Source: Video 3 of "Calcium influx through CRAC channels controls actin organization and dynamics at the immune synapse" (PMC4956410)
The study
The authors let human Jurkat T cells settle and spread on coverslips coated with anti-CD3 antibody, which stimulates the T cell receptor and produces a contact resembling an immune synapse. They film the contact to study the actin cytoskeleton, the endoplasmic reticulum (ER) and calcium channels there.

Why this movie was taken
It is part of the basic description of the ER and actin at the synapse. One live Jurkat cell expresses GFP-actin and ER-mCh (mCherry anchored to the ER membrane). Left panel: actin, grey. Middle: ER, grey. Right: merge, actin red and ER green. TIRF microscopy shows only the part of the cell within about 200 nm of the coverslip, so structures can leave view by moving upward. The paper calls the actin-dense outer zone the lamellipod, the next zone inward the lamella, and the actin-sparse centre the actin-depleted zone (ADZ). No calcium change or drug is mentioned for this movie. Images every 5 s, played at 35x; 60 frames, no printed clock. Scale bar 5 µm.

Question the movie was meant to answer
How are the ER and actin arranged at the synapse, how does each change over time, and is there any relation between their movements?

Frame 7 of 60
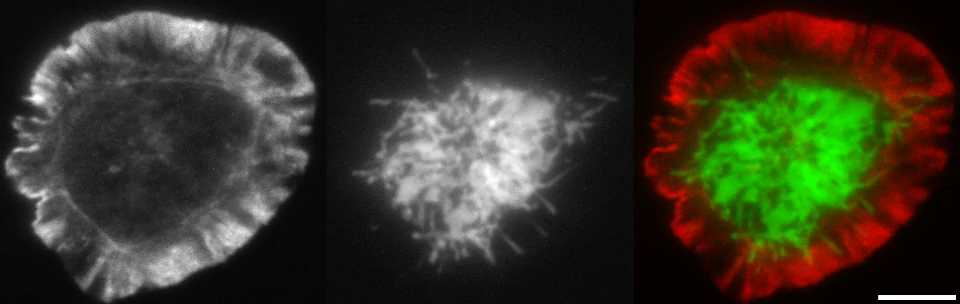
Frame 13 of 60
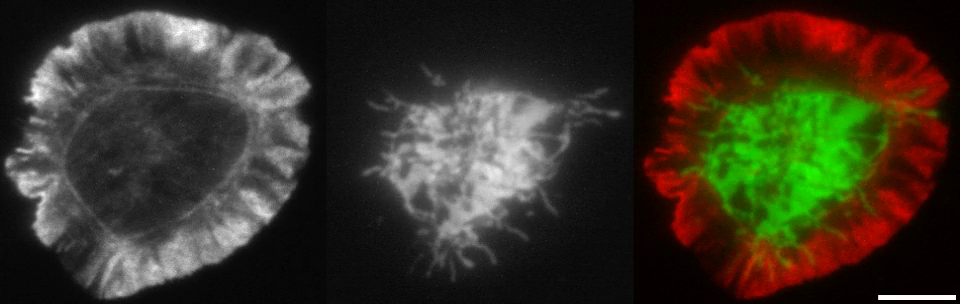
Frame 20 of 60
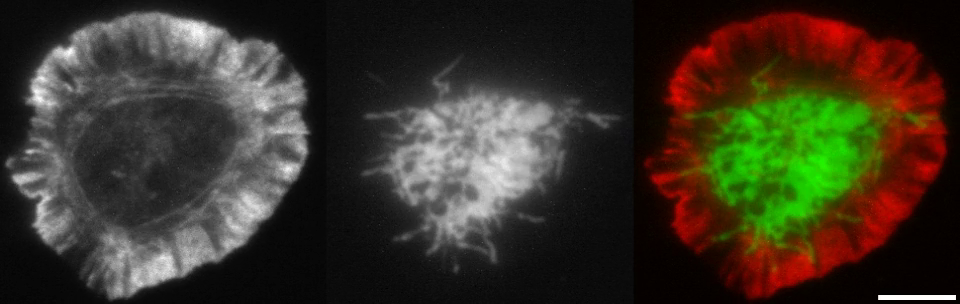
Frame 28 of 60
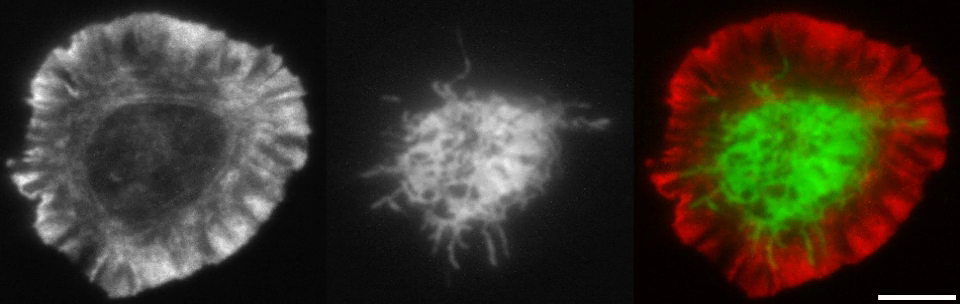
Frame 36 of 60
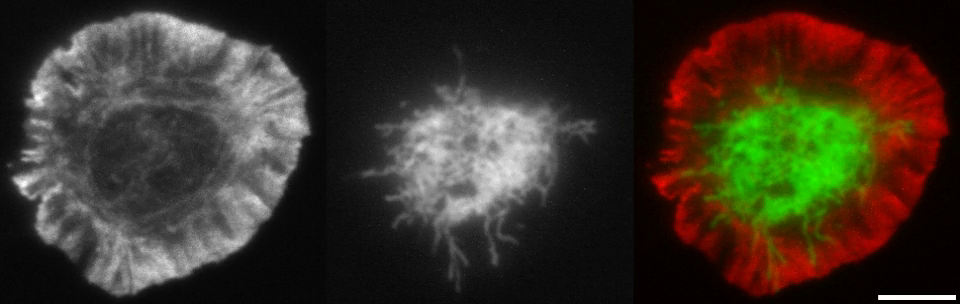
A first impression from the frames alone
One ER tubule tip stays parked for nearly five minutes while actin streams past. The tip repeatedly appears at almost the same spot while lamellipod actin flows at about 0.05-0.06 µm/s and the mat retreats. Flow at that speed would carry an unattached tip well over 10 µm. In later frames (about 39-60) it points into an unusually bright, persistent fold of actin at the cell edge, so the site itself may be specialised. A stable microtubule end, an ER-plasma membrane contact or an adhesion-linked site could hold it. This would be a long-lived peripheral ER outpost beyond the arcs. Parking is seen; anchoring is inference.

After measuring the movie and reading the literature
One ER tubule tip stays put amid actin flow
In one spread T cell, the tip of one ER tubule stayed within about 0.3 µm of one spot for four and a half minutes while the actin around it flowed inward, but it is not the tubule the first reader pointed to, and the paper already shows an immobile tubule there.

The reader claimed that one ER tubule tip on the flank opposite the actin node stays about 1 µm from the cell edge for nearly five minutes while actin streams past. Two tubules have to be separated.

The one at the described place, pointing into a bright actin fold, is not parked. Its tip rests for about a minute (frames 12-24), then probes to the cell edge several times, is drawn back at about 0.04 µm/s, close to local actin speed, and regrows. It ranges over 1.6 µm. That is the refutation the reader named.

A second tubule, at the bottom of the cell, does what the title says. In frames 6-60 its tip stays about 0.9 µm from the edge, with a spread of about 0.07 µm. It is the only one of the sites examined that parks throughout; a neighbour parks for the last 20 frames. Actin at the tubule flows inward at about 0.065-0.077 µm/s, little slower than on the denser side. The ER mat withdraws about 1.4 µm, so the tubule lengthens at its root.

The parallel elsewhere is thin. In Video 9 one tip holds its place for about 110 s, but about 2 µm from the edge. Video 2, which shows STIM1, has none. Videos 4 and 5 could not be tested.

Why it stays is untested: no movie shows microtubules, contacts or adhesions together with a parked tip. The paper's answer is that such tubules lie in actin-sparse regions. There is a lasting slit beside this one, up to about 28% dimmer than the denser flank, and flow is slightly slower there. Actin in the slit still moves, but TIRF blur could carry that motion in from the sides. I lean to a real attachment at about 0.5, against about 0.35 for sparing by the slit.

The paper has the main point already. It states that some lamellipod tubules are relatively immobile in 8 of 20 cells, and the yellow arrows of Figure 2Biii appear to mark this tubule. Figures 1, 4 and 8 do not add to it. What remains is how long and how firmly the tip is held, and that the mat withdraws from it. The nearest outside relative is ER-plasma membrane contacts anchored to focal adhesions by VAPA (PMC10917420). The result is real, mostly already shown, and its location needed correcting.

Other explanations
(a) The paper's reading: immobile because the region is actin-poor, so little drag (about 0.35). For: a persistent slit up to about 28% less bright than the denser flank, and TIRF blur can hide a deeper gap and carry neighbouring flow into it; Fig 2Biii. Against: flow is still measured on the axis and in the slit. Blur means this does not exclude it.

(b) Microtubule growth balanced against flow, or successive tubules at one place (about 0.1). Against: tip SD about 0.06 µm and the tubule is continuous in the 5-s frames after about frame 12.

(c) Artefact such as bleed-through, hot pixel or drift (under 0.05): the actin panel has no matching fixed spot, the shaft moves and other tubules come and go.

(d) The named left tubule as an outpost anchored at a specialised actin fold: not supported. It pauses, probes and is drawn back at 0.038 µm/s, close to local actin (0.026-0.04 µm/s).

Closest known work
PMC4956410 (source, opened): same cell and immobile tubule, explained by sparse actin. Left as new: 270 s duration, tip precision, actin still flowing at the tubule, mat withdrawal.

PMC10917420 (opened), nearest outside paper: in Caco-2 cells ventral ER-PM contacts barely move (400 nm/min), persist generally over 10 min and anchor to focal adhesions through VAPA. Same: ER held at the leading edge. Differs: contact foci, not tubule tips; epithelial cells; adhesions shown.

PMC11491372 (opened): B-cell synapse ER, fixed cells, no parking.

PMC7090928 and PMC6933510 (abstracts only): ER and microtubule tips.

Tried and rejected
Kymographs of eight lines: several tubules move inward, so the method detects motion. Specialised actin fold as the parking site: rejected. Stalled actin under the tip: not found, though flow is slightly slower there. Video 9 root tracking gave bad picks in frames 23-27, so the printed 1.8 µm root range is not used. Video 2 search: negative. Lag-3 flow estimates and one parallel line (0.005-0.017 µm/s) were poor or contrary and are reported as such.

